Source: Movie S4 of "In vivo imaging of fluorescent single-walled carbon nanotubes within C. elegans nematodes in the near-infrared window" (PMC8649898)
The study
The authors feed C. elegans with DNA-wrapped single-walled carbon nanotubes, which fluoresce in the near infrared, to image them inside the living worm. They also test whether the nanotubes affect the worms.

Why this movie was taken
It belongs to the biocompatibility assay. Ten synchronized adult wild-type (N2) worms were placed on each agar plate spread with either nanotubes (0.5 mg/L) or 0.1 M NaCl, at 20 °C, and allowed to lay eggs. This is the NaCl control, without nanotubes, filmed after 4 h; the matching nanotube movie is S3. Single greyscale brightfield view, 20x objective, inverted microscope; no fluorescent marker. The printed clock runs from 0 to 107880 msec (about 108 s), about 80 ms per frame; many frames are repeats, so the picture changes about every 240 ms on average. Scale bar 100 µm.

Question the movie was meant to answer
How do control worms move and behave after 4 h on the plate, for comparison with worms exposed to nanotubes?

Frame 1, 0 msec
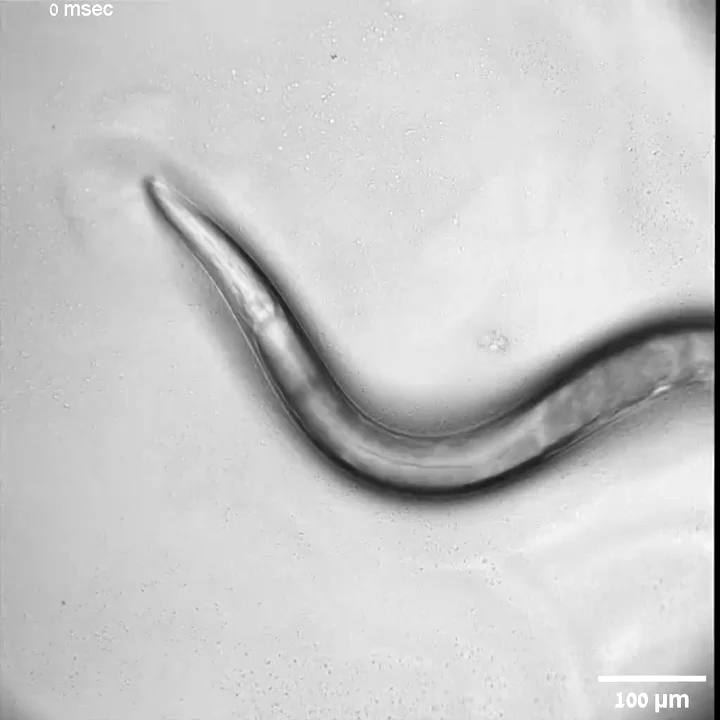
This is an adult *C. elegans*, a tube of gut and gonad inside a pressurised, elastic cuticle. Four longitudinal strips of body-wall muscle bend it dorsally and ventrally. In wild-type worms, cholinergic motor neurons contract one side while GABAergic neurons relax the other, and proprioceptive feedback helps pass each bend along the body. Waves running from head to tail drive the worm forward, and reversed waves drive it backward. The pharynx pumps and grinds bacteria for the intestine, and muscles of the uterus and vulva expel eggs. This control asks what these circuits do after four hours without nanotubes, giving a baseline for judging any toxicity.

The worm holds a smooth S-shaped posture, with opposite bends along the body, as expected of working body-wall muscle; one frame cannot show whether it is crawling or paused. The tapered end is probably the head, because the bright structure about 160 µm behind it fits the pharynx's terminal bulb. Farther back, a thin line probably marks the gut lumen, and large, clear, block-like compartments look like oocytes or embryos, consistent with a reproductive adult. A small bright feature on the body edge beside them might be the vulva. The rest of the body lies out of view, so egg laying cannot yet be judged.

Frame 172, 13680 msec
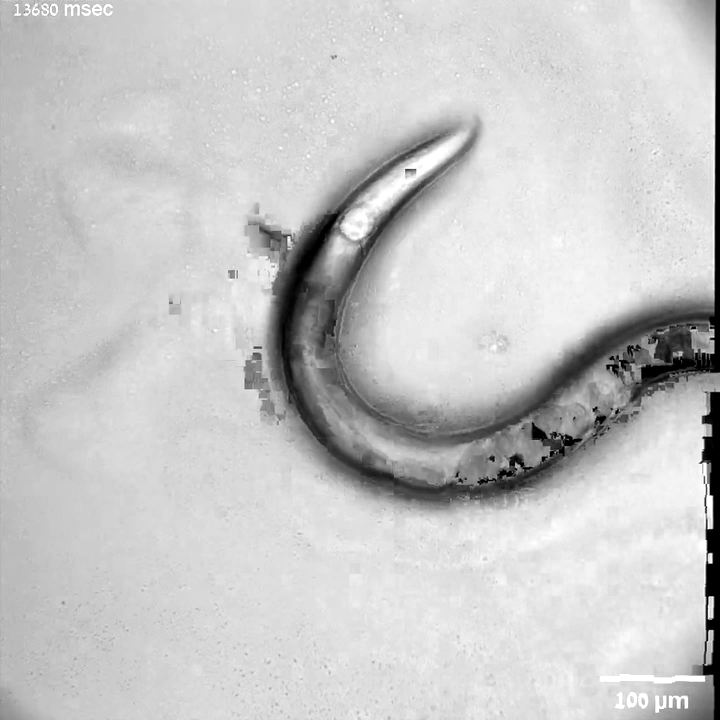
The worm creeps forward, backs up in two steps, then sets off on a new heading, a reorientation sequence that *C. elegans* uses while searching. After a slight retreat, the head swings across and advances slowly until about 7 s. The body then slides back along its own track, withdrawing the pharynx by about 120 µm by 9.1 s. It regains about 70 µm by 10.3 s, while the head swings about, then retreats roughly 100 µm more by 11.0 s. The granular spot on the agar does not move, so both retreats are the worm's own. In the last 2.4 s the worm goes forward again into a deep bend, carrying the pharynx about 200 µm farther and pointing the head back over the body's side.

In other work, AVA-class interneurons drive reversals through A-type motor neurons, AVB and B-type neurons drive forward crawling, and SMD and RIV head neurons steepen turns. A similar switch is probable here; its trigger is unknown.

The round terminal bulb is now clear, confirming the head. If the earlier vulva guess is right, this bend is dorsal, unlike typical ventral omega turns. The dark blocks over the midbody are compression artefacts, so they do not indicate eggs.

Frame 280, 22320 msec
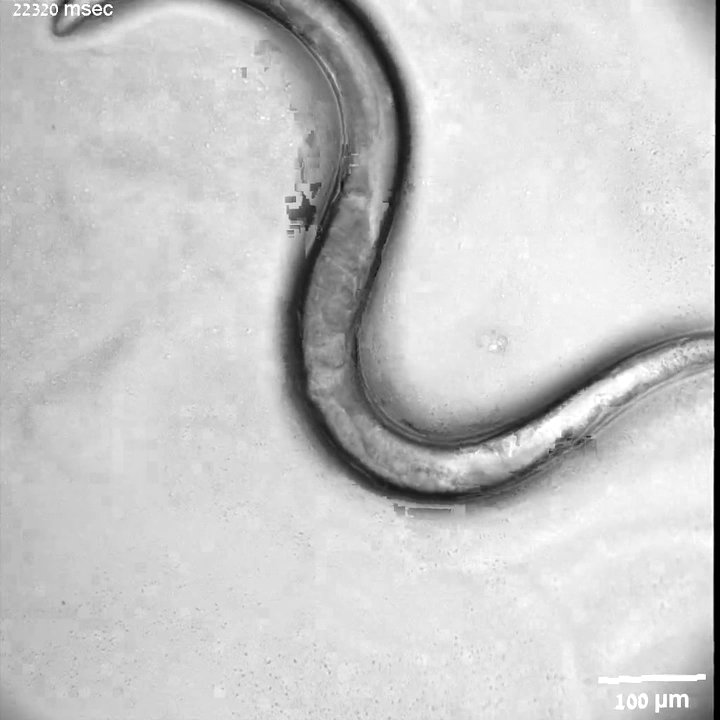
The worm crawls forward, then reverses abruptly in the last second or so. The head leaves its deep bend by swinging to the opposite side within about 1.5 s, so that bend did not develop into a full omega turn. It became part of a travelling wave instead. The body threads through nearly the same S-shaped path the head laid down, moving at roughly 70 to 80 µm/s, as expected if each body region passes its bend to the next with little slipping.

By 20.9 s the thin, whip-like tail is in view; this shape, with no fan, fits a hermaphrodite. Between about 21.1 and 22.1 s the trunk backs at least 130 µm, and the tail is replaced by thicker posterior body. The granular spot on the agar stays still, so this retreat is the worm's own, probably a brief spell of AVA and A-type drive. By 22.3 s the trunk edges headward again while the head tip reappears, so forward drive is probably returning.

Much of the trunk passes through, but no newly laid egg is visible on the agar along the track.

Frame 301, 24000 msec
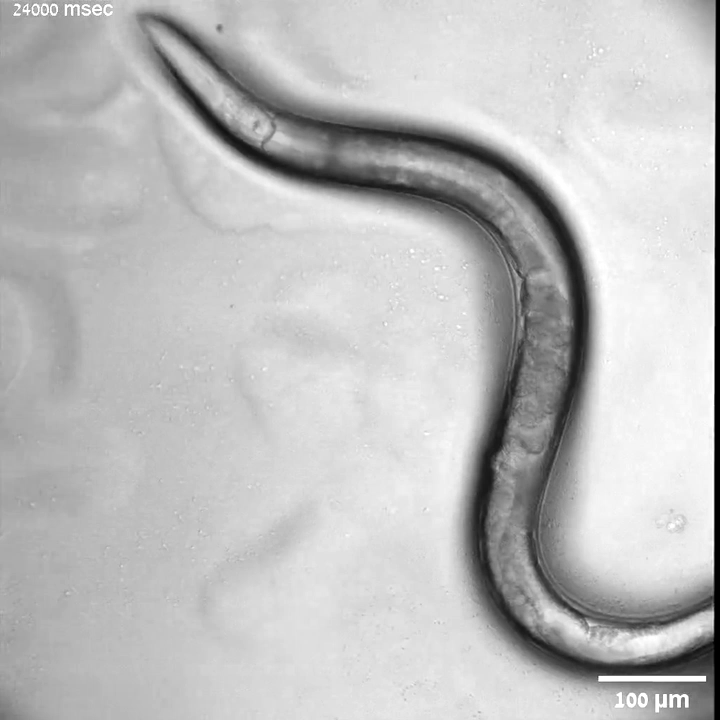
The worm has ended its reversal and is crawling forward, adding a new bend at its head while the rest of the body follows the existing path. A granular spot on the agar shows that the plate or stage shifted, first along one axis and then the other. Relative to that spot, the midbody organs travel about 95 µm headward in 1.7 s, near 55 µm/s, yet the large posterior bend stays almost fixed on the agar. Tissue passes through a stationary curve, as expected when the muscle wave runs tailward about as fast as the body advances. B-type motor neurons, driven by AVB, probably sustain this.

The tip switches its bend to the opposite side by 23.5 s and partly straightens by 24.0 s, probably through alternating dorsal and ventral head motor activity.

The plate began to shift only after 22.3 s, so it does not explain the reversal just before; it does account for much of the head's return to view in this interval.

The oocyte- or embryo-like compartments keep their order, with no egg expelled.

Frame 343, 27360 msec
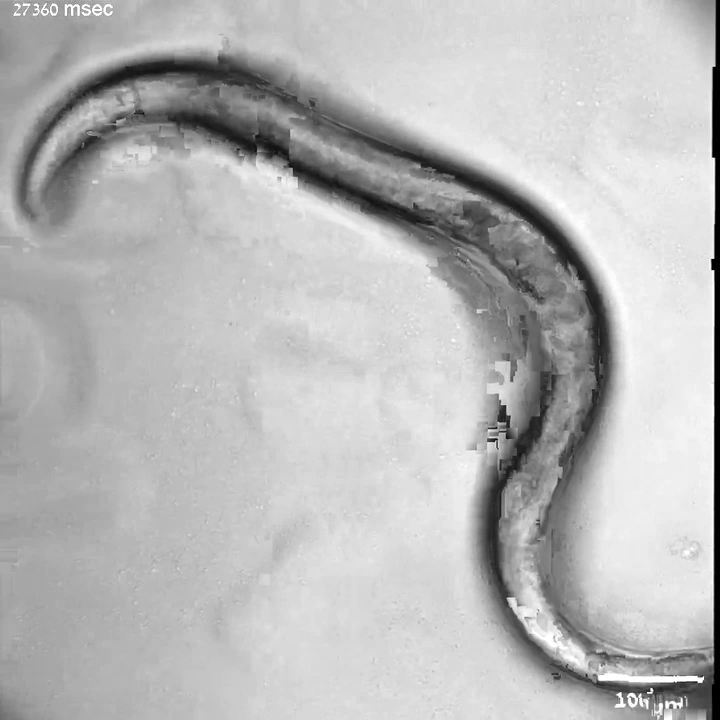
The worm keeps crawling forward while its head starts the next bend. Measured against the granular spot on the agar, the terminal bulb advances about 145 µm in 3.4 s, near 45 µm/s, and the midbody curve stays nearly fixed on the agar. The narrower posterior is now entering the rear curve, so the trunk is still following its own track, and the wave is probably still paced by the same AVB and B-type drive.

The head works on a faster rhythm. It curls away from the concave side of the midbody bend at 24.2 s and flips to the concave side by 24.7 s. It then nearly straightens by 25.2 s, hooks sharply by 25.7 s, opens by 26.2 s and hooks again at 27.4 s, all toward that concave side. Meanwhile the curve deepens behind the tip into the neck. Brief head swings riding on a slower bend are known in foraging worms, where head motor neurons such as SMD and RMD contribute. They probably do here; whether this bend will steer the whole worm is not yet clear.

Compression fragments along the inner midbody hide the oocyte- or embryo-like compartments, so they are not evidence of egg laying.

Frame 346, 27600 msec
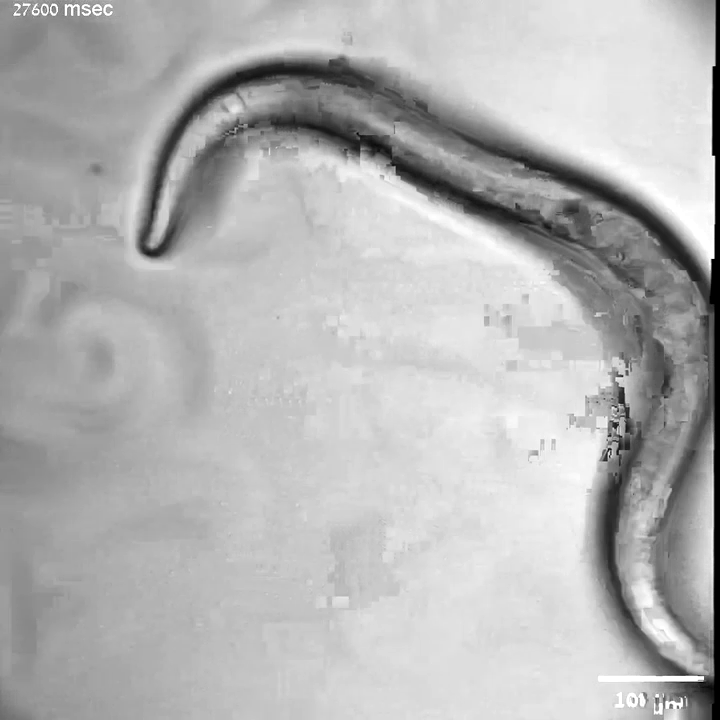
The worm keeps crawling forward and carries its head farther into the turn. Nearly all of the large displacement here is the plate or stage: neck, midbody and posterior curves, along with a round mark on the agar, shift together by roughly 100 to 110 µm in 0.24 s, far faster than this worm has been crawling. With that removed, the terminal bulb moves only about 10 µm, too little to give a new speed but compatible with the earlier pace. The posterior curves keep their form.

The head does change. Its axis from terminal bulb to tip rotates about 10° toward the concave side, while the hooked tip opens into a straighter, clearly outlined end. The tip bend probably relaxes as neck muscle on the concave side sustains the slower bend, consistent with quick head swings superimposed on a crawling wave. The motor neurons responsible cannot be identified here.

No expelled egg is visible; the midbody fragments remain compression errors.

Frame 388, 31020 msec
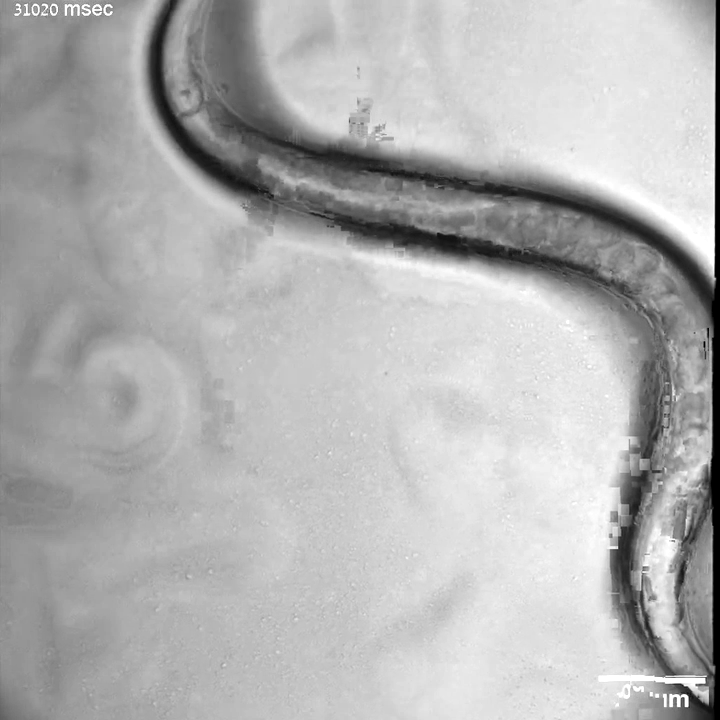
The worm drops the turn it was building, bends its head to the opposite side, and crawls off on a new heading. The anterior tip flips within about 0.5 s while the neck still curves the old way, then the neck straightens, and by 31 s the new bend includes the terminal bulb. That order fits a head-initiated wave passing tailward. Head motor neurons such as SMD and RMD probably switched muscle sides, with proprioceptive coupling recruiting the segments behind.

Forward drive is uneven. Relative to the round agar mark, the blocky midbody compartments barely advance around 28.8 to 29.8 s, at perhaps 10 to 20 µm/s, then move headward at about 50 µm/s. Such brief slowing during head steering is common in wild-type worms and need not mean weakness. The rear curve stays nearly in place as tissue threads through it.

My earlier reading that the head was steering into a turn toward the midbody's concave side is now contradicted.

The midbody compartments, visible again, keep their order, and no egg appears outside.

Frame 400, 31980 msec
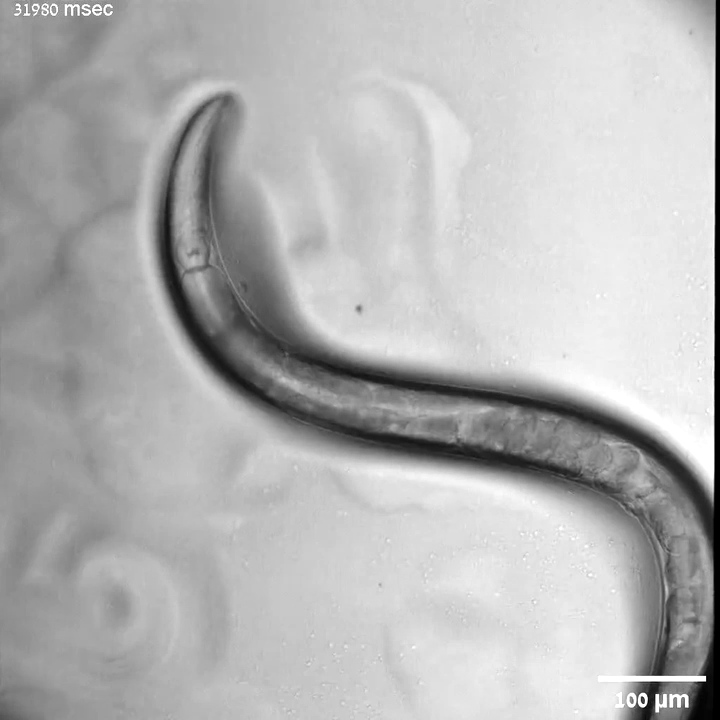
The worm keeps crawling forward, but slowly, while its head swings quickly. The plate or stage causes most of the displacement. Measured against a dark speck on the agar from 31.26 s, since compression damages the preceding frame, the terminal bulb advances about 20 µm in 0.7 s. The midbody compartments move perhaps 10 to 15 µm, and the broad neck and midbody bends stay nearly fixed on the agar. Forward drive has probably weakened briefly without reversing.

The tip is hooked toward the concave side of the neck bend at 31.5 s, nearly straight at 31.74 s and hooked the same way again at 31.98 s. Tip motion this fast, over a nearly stationary neck bend, again fits foraging swings riding on the slower crawling wave, probably through RMD and SMD neurons.

The narrowing behind the bulb is now sharp, probably the pharyngeal-intestinal junction. Pumping cannot be resolved at this sampling rate. The rounded compartments keep their order, and no egg appears outside.

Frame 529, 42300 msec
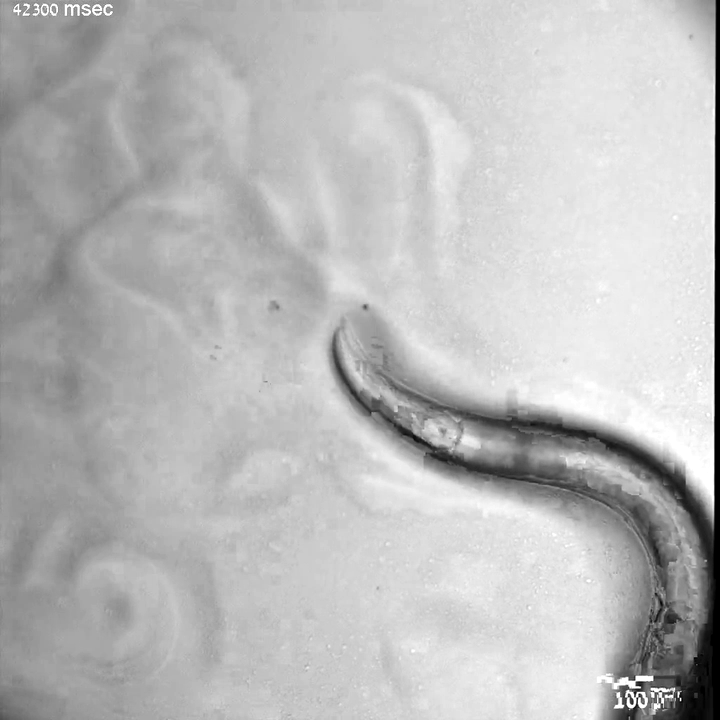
The worm stops crawling forward and backs up in three separate bouts. The agar speck beside the neck stays put, so the backing is the worm's own. The terminal bulb first creeps about 20 µm forward, then retreats about 100 µm between 33.5 and 34.9 s. It inches some 35 µm forward by 36.8 s, backs roughly 125 µm by 38.6 s, and stays almost still until 40.6 s. It then withdraws another 100 µm by 41.8 s and stops.

The trunk backs through nearly the same bends, leaving faint outlines on the agar where the head and neck lay, as expected when the muscle wave travels tail to head. AVA and A-type neurons probably took over from AVB and B-type in each bout. Their drive lapses in between, once with slow forward crawling returning and once with a plain pause.

The head hooks one way and swings across to the other during the forward interval, by 36.8 s, but stays fairly straight during the second backing. In other work, tyramine suppresses exploratory head movements during touch-evoked backing (PMC3614513), which fits but is not proven here. No omega turn or egg is visible.

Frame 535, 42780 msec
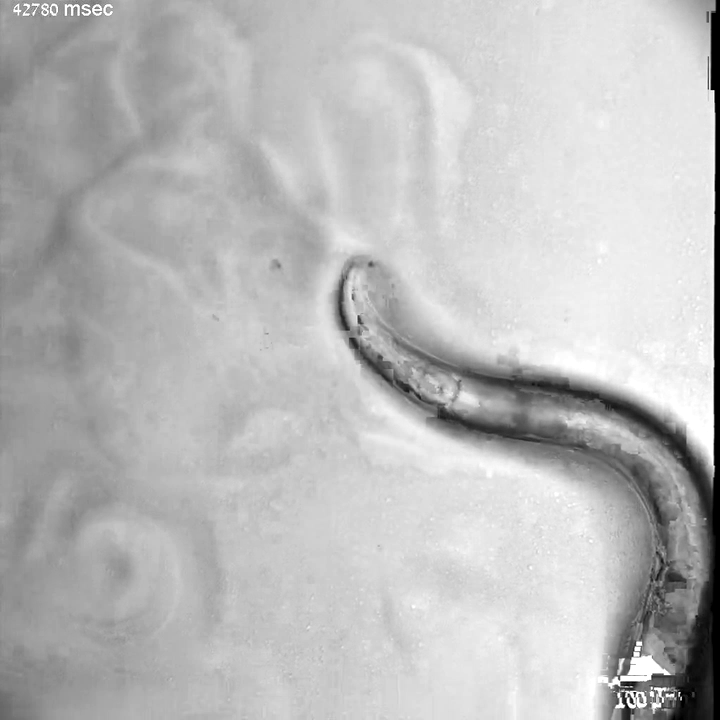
The worm has probably stopped backing up, and only its head is clearly active. Almost all of the large displacement is the plate or stage: the agar specks shift by nearly the same amount as the terminal bulb and midbody. With that removed, the bulb moves no more than about 10 µm, headward if at all, while the midbody organs and trunk bends stay in place on the agar. Reversal drive has therefore lapsed, at least briefly, but half a second cannot show whether forward crawling is resuming.

The tip, which lay short of the nearby speck, extends and hooks toward it by 42.8 s, tightening the existing neck bend toward its concave side. Compression errors at 42.5 s obscure the steps between. Head motor neurons such as SMD and RMD are probably contracting neck muscle independently of the stationary trunk, consistent with head activity returning as the reversal circuit quiets. No egg is visible.

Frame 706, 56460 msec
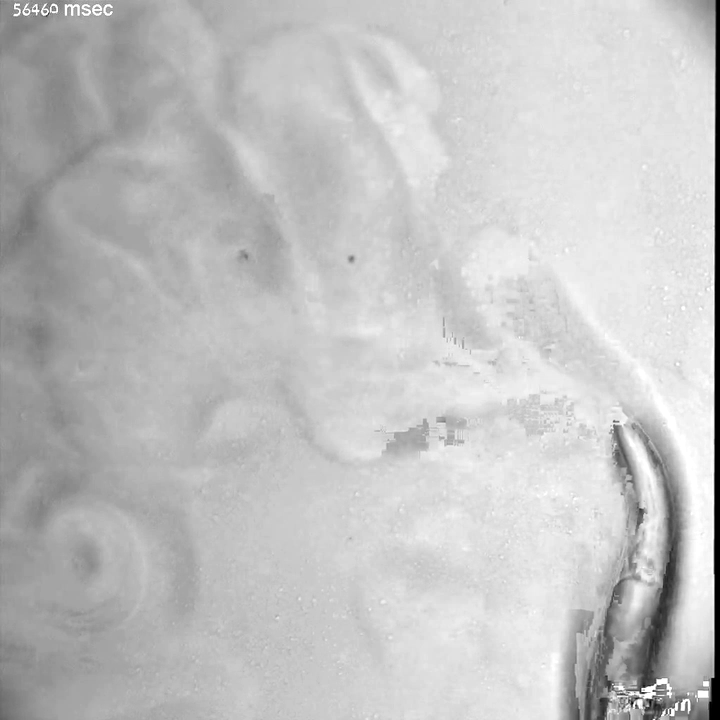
The worm first resumes forward crawling, confirming that its previous backing had ended, then backs up farther than before, in three bursts separated by slow forward creeping. The terminal bulb advances about 180 µm by 49.7 s as the head extends, then bends strongly to the side opposite its 42.8 s hook. The oocyte- or embryo-like compartments move headward with it.

The bulb then retreats about 225 µm by 51.9 s and regains some 35 µm by 53.1 s. It withdraws about 120 µm in half a second, creeps ahead again until 55.7 s, and pulls back roughly 180 µm by 56.5 s. The last burst runs near 250 µm/s. AVA and A-type drive probably comes in pulses, with AVB and B-type drive briefly returning between them.

The head leaves its old track in the pauses, extending to one side at 52.4 to 53.1 s and hooking to the other by 55.3 s. In the last burst it straightens and slides back along the trunk's bend, leaving a groove in the agar. This fits, but does not prove, head-swing suppression by RIM tyramine during backing. Longer reversals often lead to omega turns in other work; none is visible yet. No egg is visible on the exposed agar, where the blocky patches are compression errors.

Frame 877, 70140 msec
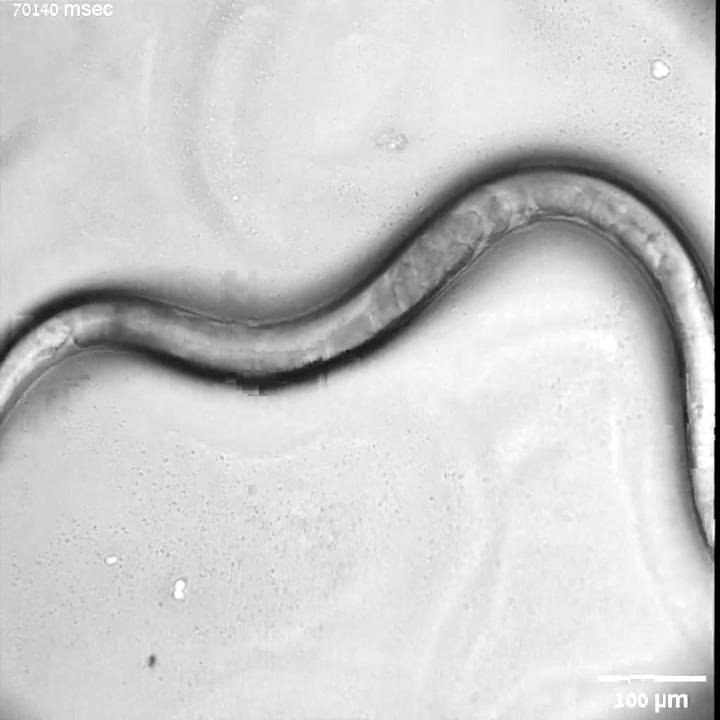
The worm ends its earlier backing, runs forward, reverses again even farther, then leaves on a new track. By 58.9 s its bulb has withdrawn only another 50 µm or so and the head swings about 50° across. Forward crawling follows, covering roughly 200 µm from 61.0 to 63.2 s, measured against the granular agar spot. From about 63.7 to 66.5 s the bulb then backs some 700 µm, first along its own groove, averaging near 250 µm/s. This is the longest retreat so far.

By 66.5 s the head bends steeply to the other side, without closing an omega turn, and by 67.0 s the worm is already moving forward. It then straightens and advances some 320 µm in 2.2 s beside the old track, with the rear curve fixed on the agar. AVA-driven reversal probably gave way to SMD/RIV head steering, then AVB. The plate moved just as the retreat began, so vibration might have provoked it.

Such speeds argue against motor impairment in this control. Bright grains nearby are under 20 µm, too small for eggs.

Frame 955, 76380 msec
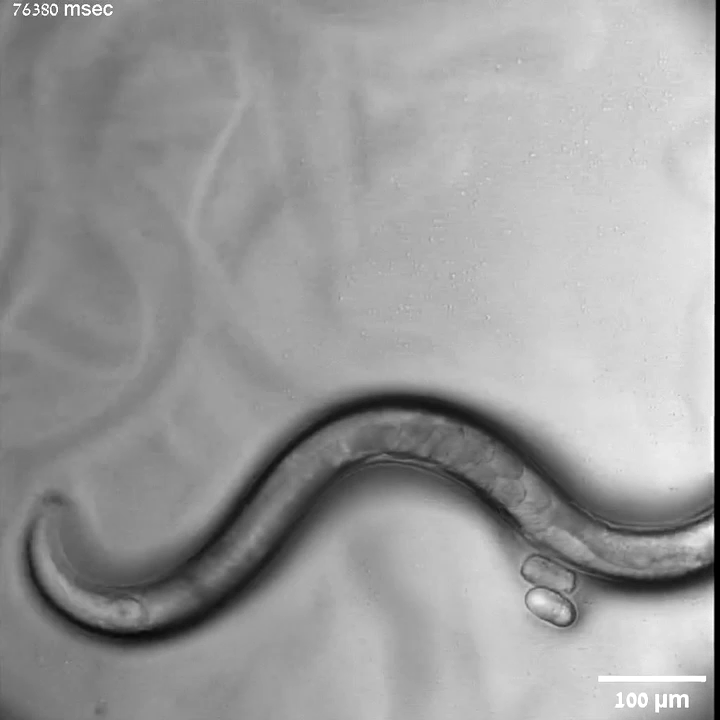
The worm makes a sustained, fast forward run, lays two eggs in quick succession and slows as they come out. This is the first egg laying seen in this control. Measured against an agar grain, the terminal bulb advances at roughly 130 to 150 µm/s around 70 to 71 s and 73 to 74 s. The head alternates sides and the trunk follows its bends, consistent with continued AVB and B-type drive.

The two smooth ovals, each about 50 by 30 µm, match *C. elegans* eggs. They touch the midbody about 650 µm behind the head tip, beside a small notch that is probably the vulva, so this is the ventral side, as guessed earlier. Neither egg is on that patch of agar by 75.7 s and both are there at 75.9 s, so they probably came out within half a second. The trunk then advances at only about 40 to 80 µm/s.

HSN serotonin, with VC acetylcholine, probably excited the vulval muscles to open the passage while uterine contraction and internal pressure helped push eggs out. In other work, HSN also speeds crawling around egg laying, with AVF implicated (PMC10081309), and VC neurons slow it during egg release (PMC5142809); both might apply here. Remaining compartments probably include retained embryos.

